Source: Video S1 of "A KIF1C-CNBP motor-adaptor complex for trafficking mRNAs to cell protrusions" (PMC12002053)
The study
The authors ask which proteins take part in the distribution of certain mRNAs in mammalian cells. They reduce candidate proteins, the RNA-binding protein CNBP or the kinesin KIF1C, with siRNA and track single mRNAs in live cells.

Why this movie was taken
It is one of three tracking movies (control, CNBP or KIF1C siRNA). This one is probably the control, but no label confirms it. NIH/3T3 mouse fibroblasts express a NET1 reporter mRNA with MS2 hairpins, bound by MCP-Halo carrying a nuclear localization signal and labelled with a fluorescent Halo ligand. Left: fluorescence (green); cytoplasmic spots are individual mRNAs, and the large nuclear signal is excess coat protein. Right: the same cell, with small circles that are probably detected spots and accumulating TrackMate tracks, probably coloured by total displacement as in the matching figure. Spinning disk confocal, about 6.66 frames per second for 1 min; clock in seconds. Scale bar 5 µm.

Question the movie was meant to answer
How do individual reporter mRNAs move over one minute, and where in the cell?

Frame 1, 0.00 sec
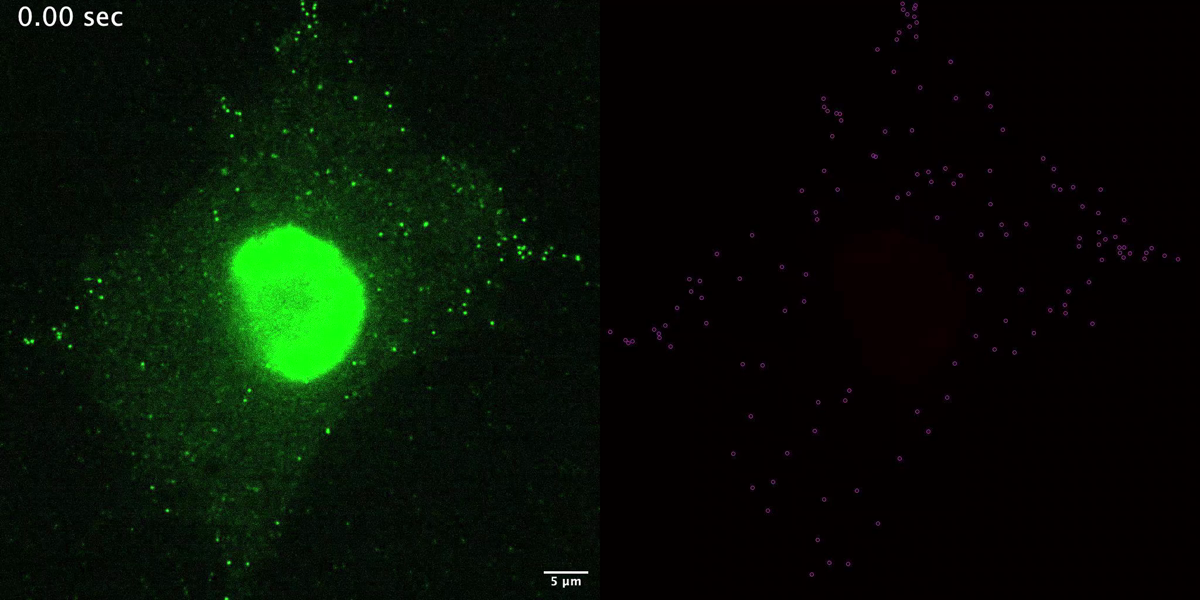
This fibroblast is sorting one transcript, the NET1 reporter mRNA, toward its edges, and the frame catches the result of that sorting before any movement can be seen. MCP-Halo binds the MS2 hairpins, and many copies on one RNA make it a countable spot. The coat protein's nuclear localization signal draws the unbound excess into the nucleus, which keeps the cytoplasm dim but leaves the nucleus too bright to reveal transcripts there.

In other work, NET1-type mRNAs carry GA-rich 3′UTR sequences that direct them to protrusions; the kinesin KIF1C carries them along microtubules [PMC8594469], and the GA-rich elements also recruit the RNA-binding protein CNBP [PMC12991119]. Knocking down either protein tests their roles. Tracking can separate directed runs from diffusion and from anchoring.

Here the cell is spread, with several tapering extensions. Reporter mRNAs crowd toward the ends of three of them, while others lie scattered singly through the cytoplasm between nucleus and edge. The fourth extension holds only a few in the part we see, but it narrows out of the view, so its tip cannot be judged. This outward bias fits transport machinery that was already working, as expected for a control, but local retention or selective stability could produce the same pattern. The circles mark detections only; no tracks exist yet.

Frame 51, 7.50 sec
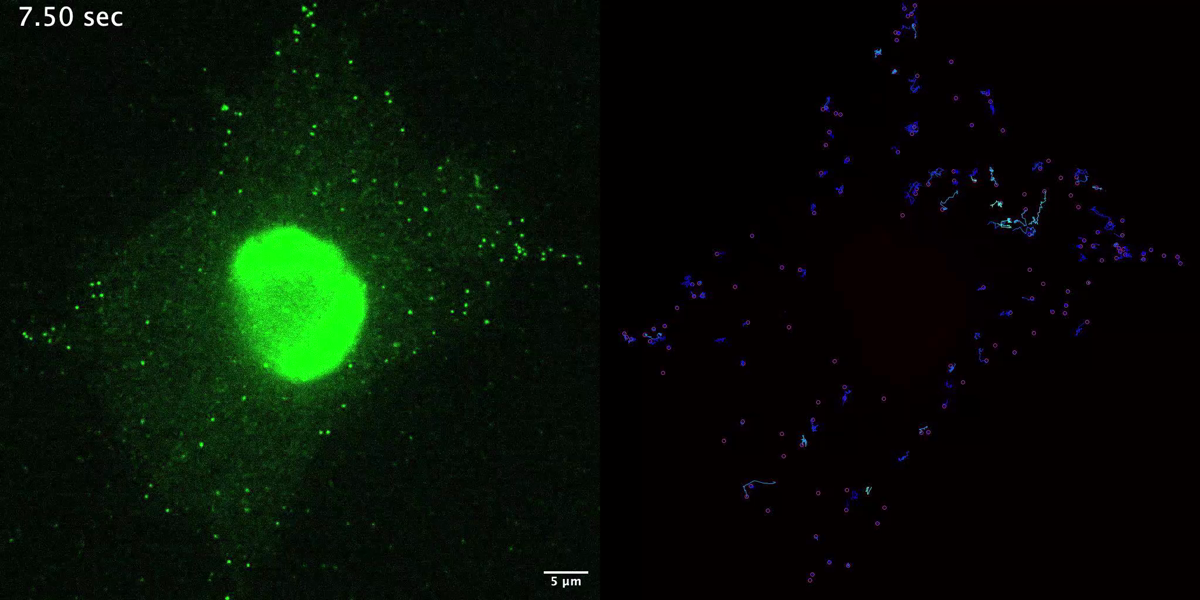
The transcripts separate into three behaviours: most hold nearly still, some wander and a few travel. At the crowded tips a typical mRNA shifts only about 0.1 to 0.2 µm in 2 s and the clusters persist, so these RNAs are probably tethered. Most RNAs in the sparsely loaded extension, and many in the flank between the nucleus and the most heavily loaded extension, are just as still, so tethering is not special to crowded tips. In the broad lobe of cytoplasm between two crowded extensions, by contrast, RNAs move about 0.6 µm in 2 s and keep turning, as expected for large RNA-protein particles diffusing; the longest tangles there may also include tracks switching between neighbours.

A few mRNAs go farther. On the side of the sparsely loaded extension, one covers about 3.7 µm between 0.3 and 2.7 s at roughly 1.5 µm/s, ending nearly 3 µm farther from the nucleus, then stops. After 6 s another moves about 2 µm outward within a second, toward a minor corner of the cell that already holds a few RNAs. The speed and straightness suggest a microtubule motor, plausibly KIF1C, though neither motor nor microtubule is labelled. Transport thus engages few RNAs at a time, against a largely stationary population.

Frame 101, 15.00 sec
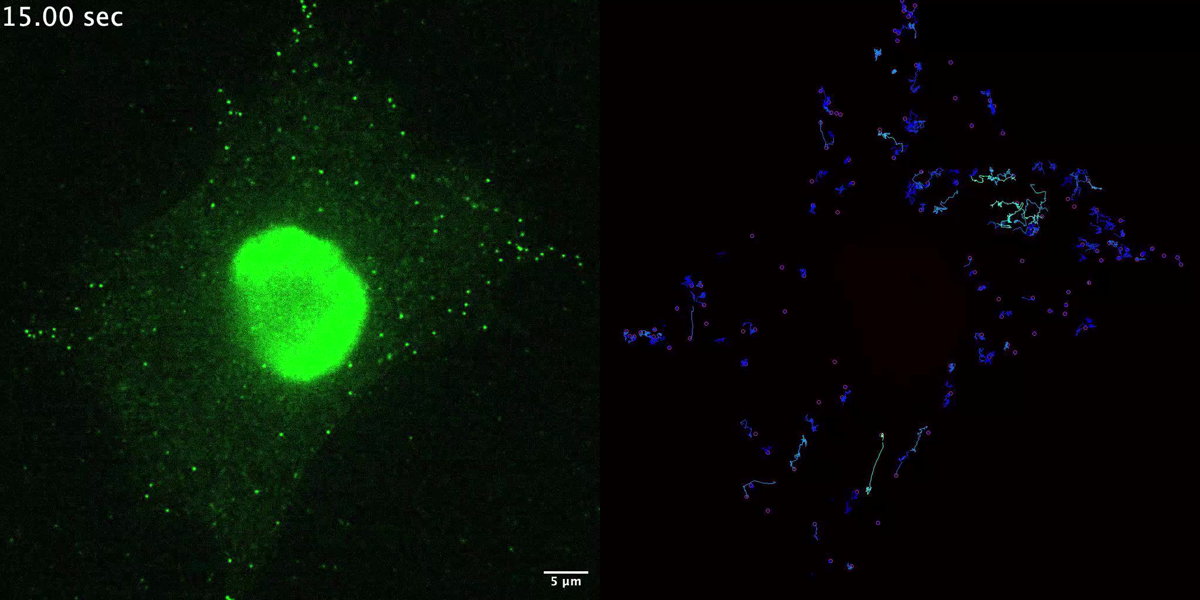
The fibroblast also moves reporter mRNA inward, so its outward bias cannot come from one-way traffic. In the sparsely loaded extension, an mRNA that had been jittering in place set off at about 9.3 s and by 11.4 s had run about 6 µm nearly straight toward the nucleus, then stopped. At roughly 3 µm/s, that is far too fast and straight for diffusion. Dynein, the minus-end microtubule motor, is a plausible driver, though a plus-end motor on a microtubule of opposite orientation could do the same.

Another mRNA in this extension gained about 3 µm outward in a slower, wavering path. At the base of one crowded extension, a single mRNA left a small group and moved nearly 4 µm across the extension between about 11.7 and 14.2 s, in two steps with a short pause, so runs need not point in or out. The mRNA heading for the minor corner of the cell completed about 5 µm of stepwise outward travel by 12 s and halted beside the RNAs already there, a small delivery to the edge.

The tip clusters still barely move while their tracks remain compact. With traffic in several directions, this strengthens the case for retention at the tips.

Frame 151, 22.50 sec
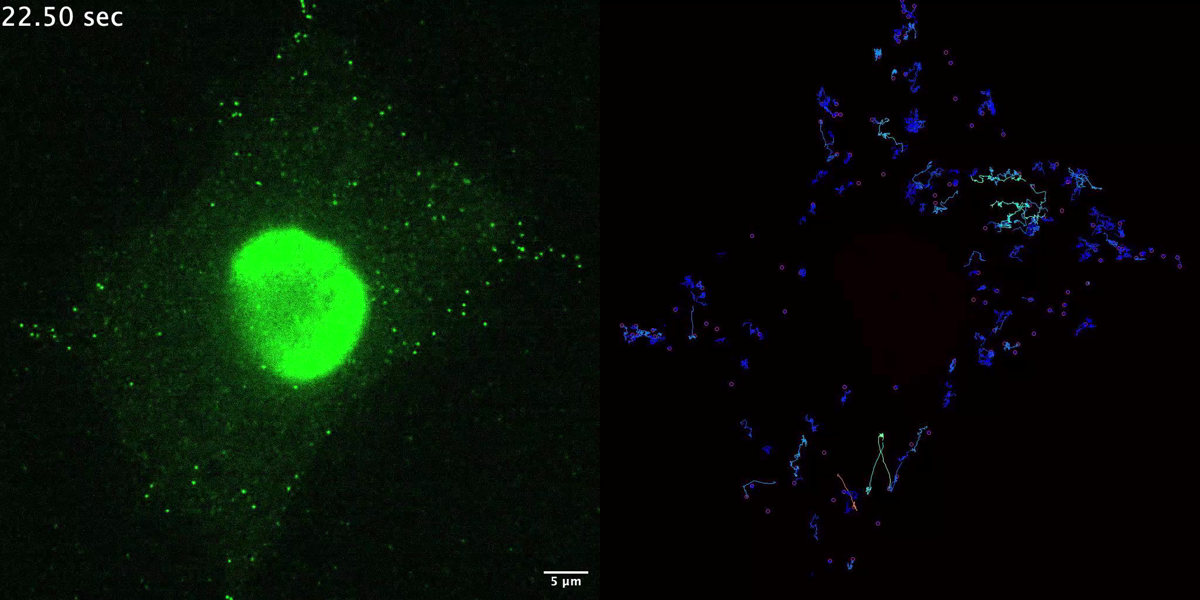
The reporter mRNA that ran inward in the sparsely loaded extension is now being carried back out, so one transcript can apparently engage opposing transport in turn. It stayed near the inner end of its run until about 19.7 s, a pause of roughly 8 s. By 22.50 s it had gained a nearly straight outward path of about 6 µm, averaging about 2 µm/s. It now lies about 2.5 µm to one side of where the inward run began, so it probably switched microtubules as well as direction. The spot can be followed continuously from the pause into the run; only as it skims past another RNA at about 22 s could the two have been exchanged. Dynein followed by a kinesin such as KIF1C would explain the reversal, and in other work the adaptor HOOK3 couples these two motors [PMC11996680]; one motor type on oppositely oriented microtubules is also possible.

Two neighbours also moved outward. One finished a 3.6 µm run at about 15.75 s, at nearly 3 µm/s, and settled beside the cell edge. The other ran about 4 µm between 16.5 and 20 s, slipped back about 1 µm and then returned.

Elsewhere, RNAs mostly stay still or add to local tangles, and the tip clusters persist. In this extension, then, several RNAs have used fast transport within a few seconds of each other.

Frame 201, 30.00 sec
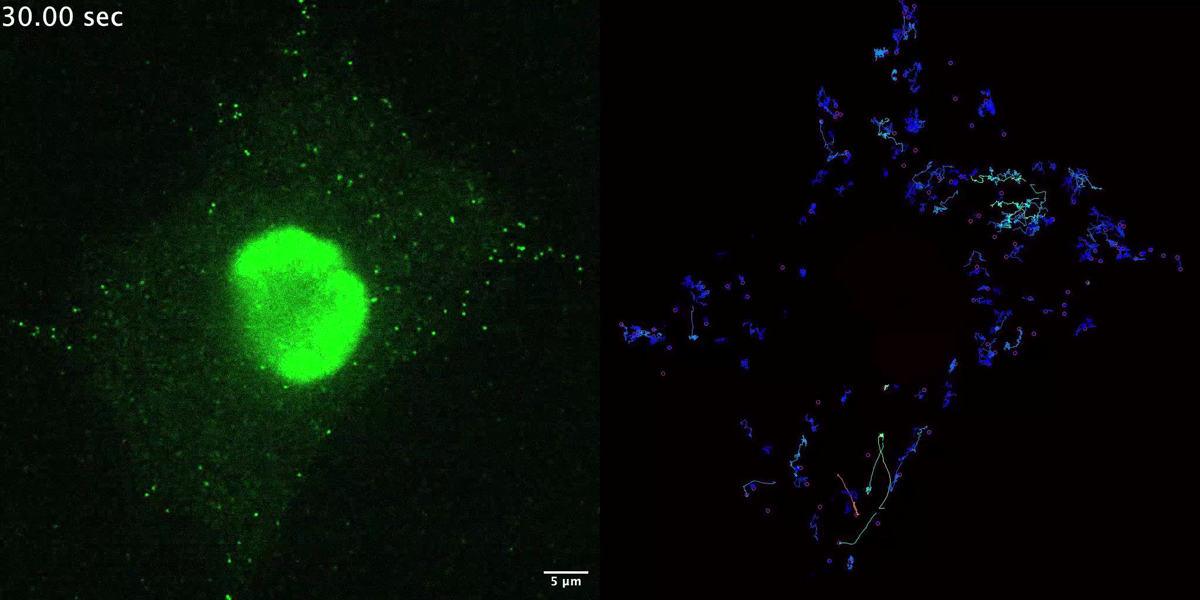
The reporter mRNA heading outward in the sparsely loaded extension kept going and then parked. It passed the level where its inward trip began, slid sideways by about 2 µm at the end, and stopped at about 26.2 s. Its net outward travel since the pause near the nucleus is about 13 µm, at roughly 2.4 µm/s along the path. Its spot then stays visible and motionless to 30.00 s, several micrometres short of where the extension leaves the view. The RNA was therefore neither lost nor out of focus; it probably lost its motor or was caught by a local anchor, and the sideways step could be a switch between microtubules.

Elsewhere, two short fast moves stand out from the tangles. In the crowded extension opposite this one, an mRNA covered about 2 µm outward within a second, at about 23.5 s, into the tip cluster. In the lobe between two crowded extensions, another ran about 3 µm inward in roughly a second, shortly after 25 s. Between the nucleus and the sparsely loaded extension, a short new track appears by 28.80 s, too brief to classify.

The tip clusters hold. Processive runs can thus span much of an extension and end in a stable stop, but few transcripts make them.

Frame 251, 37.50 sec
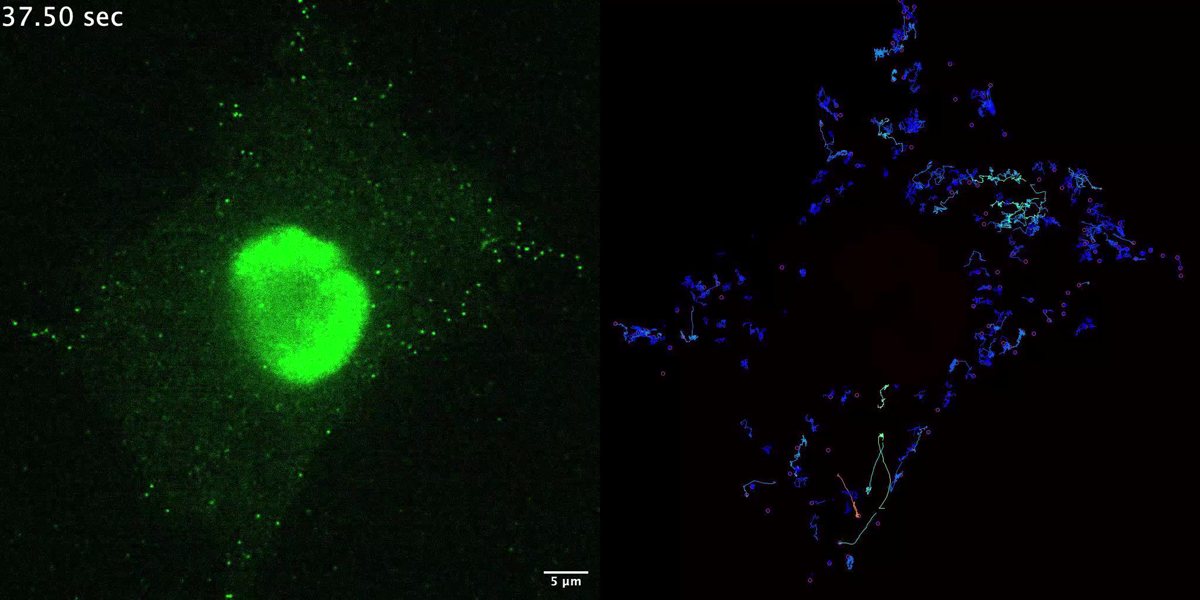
The fibroblast makes two fast deliveries in this interval, one of which adds an mRNA to a crowded tip. In the lobe between two crowded extensions, one RNA left the wandering group at 33.9 s, ran 4.4 µm outward in about 1.4 s, over 3 µm/s, and stopped in the most heavily loaded extension. It then only crept and was still there at 37.50 s. This is the sequence expected of motor transport followed by capture, although no motor or anchor is labelled.

At about 31.5 s another RNA left the same lobe and ran about 12 µm by 35.6 s, at about 3 µm/s. It curved past the side of the nucleus to the cell's opposite flank and settled among the RNAs there. The overlaid tracks omit this run, but the spot is visible throughout. It kept nearly the same distance from the nucleus, so fast transport can redistribute RNA sideways without delivering it to a tip.

In the sparsely loaded extension, the RNA that had travelled 13 µm outward remains parked, now for about 11 s. The short track between the nucleus and that extension grows to about 2 µm, wavering and mostly outward, slowly enough for diffusion or brief motor attachments. The tip clusters persist and the cell edge holds its position.

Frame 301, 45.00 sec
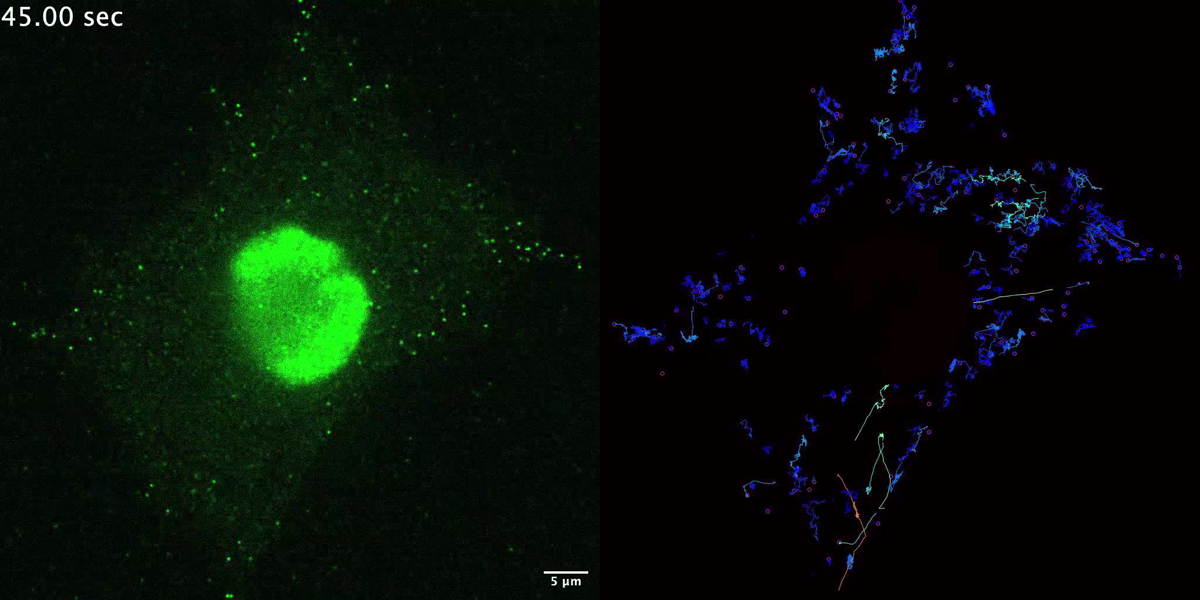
Fast transport engages three more reporter mRNAs within a few seconds, two outward and one inward, and two of them had been parked beforehand. In the sparsely loaded extension, the mRNA that had run about 4 µm by 20 s and then stayed put began to creep outward at about 38.3 s. It sped up, covered nearly 10 µm and reached the edge of the view at about 44 s, where it can no longer be followed. The mRNA wandering between the nucleus and this extension set off at about 41 s and ran at least 6 µm outward by 43.80 s, at over 2 µm/s, before fading. Slow or paused RNAs can therefore still engage a motor, plausibly KIF1C for these two.

On the flank facing the most heavily loaded extension, an mRNA that had held one position from the start of the movie until about 37 s hopped about 1 µm and paused. From 40.65 s it ran about 12 µm nearly straight inward, at about 3 µm/s, and by 45.00 s it sat against the nuclear edge. Dynein is the likeliest driver. Its release shows that a stationary RNA is not permanently anchored.

The tip clusters stay confined. Halted and mobile RNAs are thus states that one transcript can exchange, not fixed classes.

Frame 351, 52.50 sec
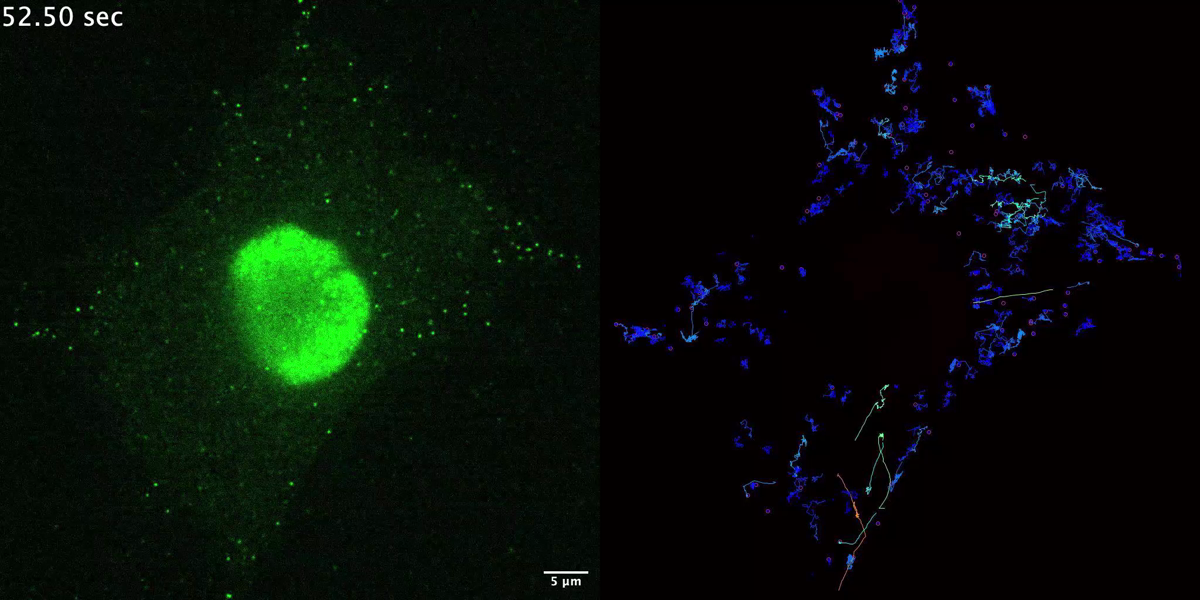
The fibroblast passes from one last run into a quiet phase of transport. On the side away from the sparsely loaded extension, a reporter mRNA that set off at about 44.5 s kept going until about 47 s. It ran about 5 µm nearly straight toward the crowded extension opposite, at about 2 µm/s, obliquely outward; the overlaid tracks do not show it as a long run. After that no new long run appears. The three earlier travellers cannot all be judged: one had reached the edge of the view, another had faded in the cytoplasm, and the RNA at the nuclear edge is masked by the nuclear coat-protein signal or by its neighbour. A halted track therefore does not prove that the RNA was anchored on arrival.

Between the nucleus and the most heavily loaded extension, several RNAs stay together as a loose, recognisable group. Some hold still and others shift by about 1 to 2 µm, so this cytoplasm also slows RNAs, probably through crowding or transient binding. The tip clusters persist, and the mRNA that joined the most heavily loaded extension at about 35 s has stayed there, consistent with long-lived retention of RNAs that brief, sporadic motor runs supply.

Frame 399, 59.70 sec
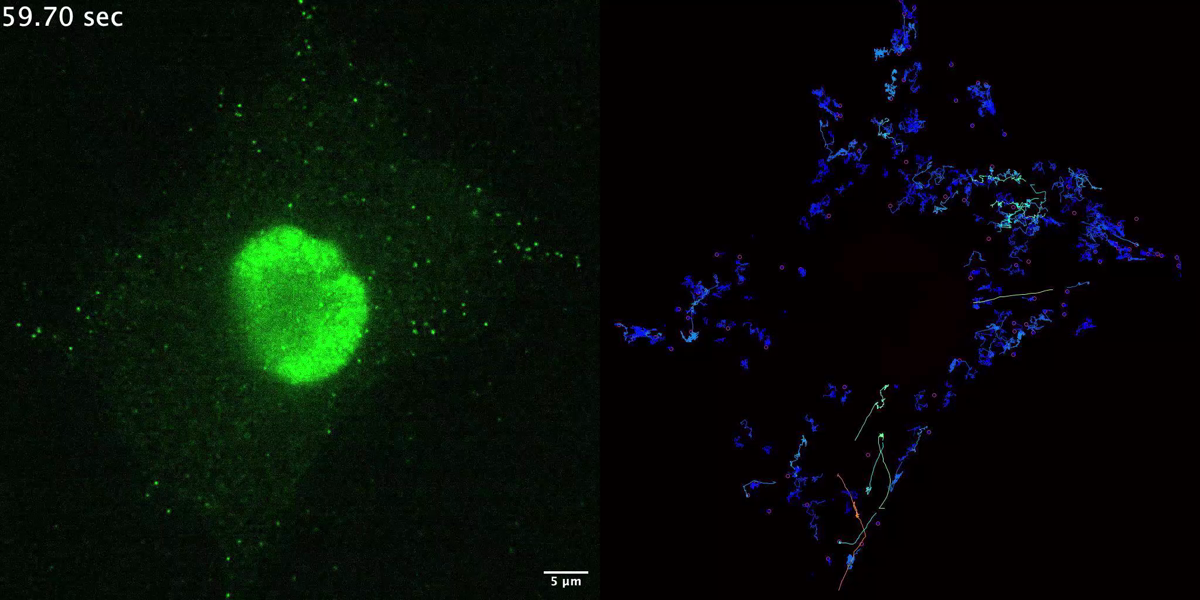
The fibroblast ends the minute quietly: no reporter mRNA makes a new long run. Between the nucleus and the most heavily loaded extension, the loose RNA group rearranges by about a micrometre or two, as expected for particles moving in a confining cytoplasm. The tip clusters remain, but not equally. The most heavily loaded extension keeps about ten RNAs, including the one delivered at about 35 s, whereas two other crowded tips show fewer than at the start. Fading, focus and loss beyond the view could account for part of that thinning.

Over the whole movie, most transcripts stayed local while about a dozen made fast runs of several micrometres, outward, inward and sideways. Roughly half of the clear runs lay in the sparsely loaded extension, so traffic is not simply greatest where mRNA is densest. At least two runs ended beside other RNAs at the edge, where the RNA then held still for 20 s or more. Occasional delivery plus retention is therefore a reasonable account of the peripheral pool, but RNAs also hold still away from the crowded tips, so what makes tips special remains open. Whether CNBP or KIF1C drives the runs needs the knockdown movies, because neither protein is seen here.

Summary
The fibroblast keeps NET1 reporter mRNA biased toward its periphery while only a few transcripts travel far. At 0 s the mRNAs already crowd the ends of three extensions. These clusters persist to 59.70 s, although two of them look thinner by the end. Most RNAs hold nearly still, at the tips and elsewhere, while those in one lobe of cytoplasm between two crowded extensions wander as if diffusing. About a dozen make fast, nearly straight runs, probably along microtubules. In the sparsely loaded extension, one RNA ran about 6 µm inward between 9.3 and 11.4 s, paused about 8 s, travelled about 13 µm back out by 26.2 s and then stayed parked to the end. At 31.5 to 35.6 s another ran about 12 µm sideways past the nucleus. At 33.9 s an RNA ran 4.4 µm into the most heavily loaded extension and remained there. Between about 38 and 44 s two RNAs ran outward, and by 45 s one that had been still for most of the movie ran about 12 µm inward to the nuclear edge. A last run ended at about 47 s. Known biology suggests KIF1C outward, dynein inward and anchoring at the tips, but no motor, microtubule or anchor is labelled.

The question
Over one minute, most reporter mRNAs stay within a micrometre or two, both at the extension tips and nearer the nucleus, while a few run about 3 to 13 µm at roughly 1.5 to 3.5 µm/s. That resembles earlier work on protrusion mRNAs, where directed tracks were about 3 to 6% of the total and KIF1C carried a Net1 reporter at 2.6 µm/s [PMC8594469]. Runs go outward, inward and sideways, about half of them in the sparsely loaded extension. The movie answers this for the cytoplasm of one cell, with limits: dense spots confuse tracking, the overlaid tracks omit at least one long run, two extensions leave the view, and RNAs inside the bright nucleus cannot be followed. The 0 s frame shows the distribution, 15 s the inward run, 30 s the reversal and parking, 37.50 s the delivery to a crowded tip, 45 s the renewed runs, and 59.70 s the surviving clusters. It does not show which proteins drive movement or whether peripheral enrichment depends on them; that requires the knockdown movies. Even there, inward runs may depend on KIF1C, which activates dynein through HOOK3 in vitro [PMC11996680].

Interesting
1. One mRNA reversed after its pause near the nucleus, returned along a different path and then parked. It may carry, or recruit in turn, opposing motors. I am sure of both runs and fairly sure they belong to one RNA, which passed close to another only once. Sparse labelling with microtubule plus-end and motor imaging, then acute dynein inhibition, would test this.

2. RNAs switch between parked and running. One RNA held still for about 37 s before running inward, another paused about 17 s before running outward, and two that reached the edge stopped there and stayed for 20 s or more. Stationary RNAs also lie outside the crowded tips, so stillness alone does not define a tip anchor. I am fairly confident of the switching, less so of its cause. Photoconverting RNAs at tips and elsewhere would compare residence times.

3. Runs came irregularly: several between 9 and 26 s, two overlapping at 31 to 36 s, four between 38 and 47 s, and none after. Transport could be coordinated or simply random; with about a dozen events I cannot tell. Waiting times from many cells, compared with a random model, would decide.

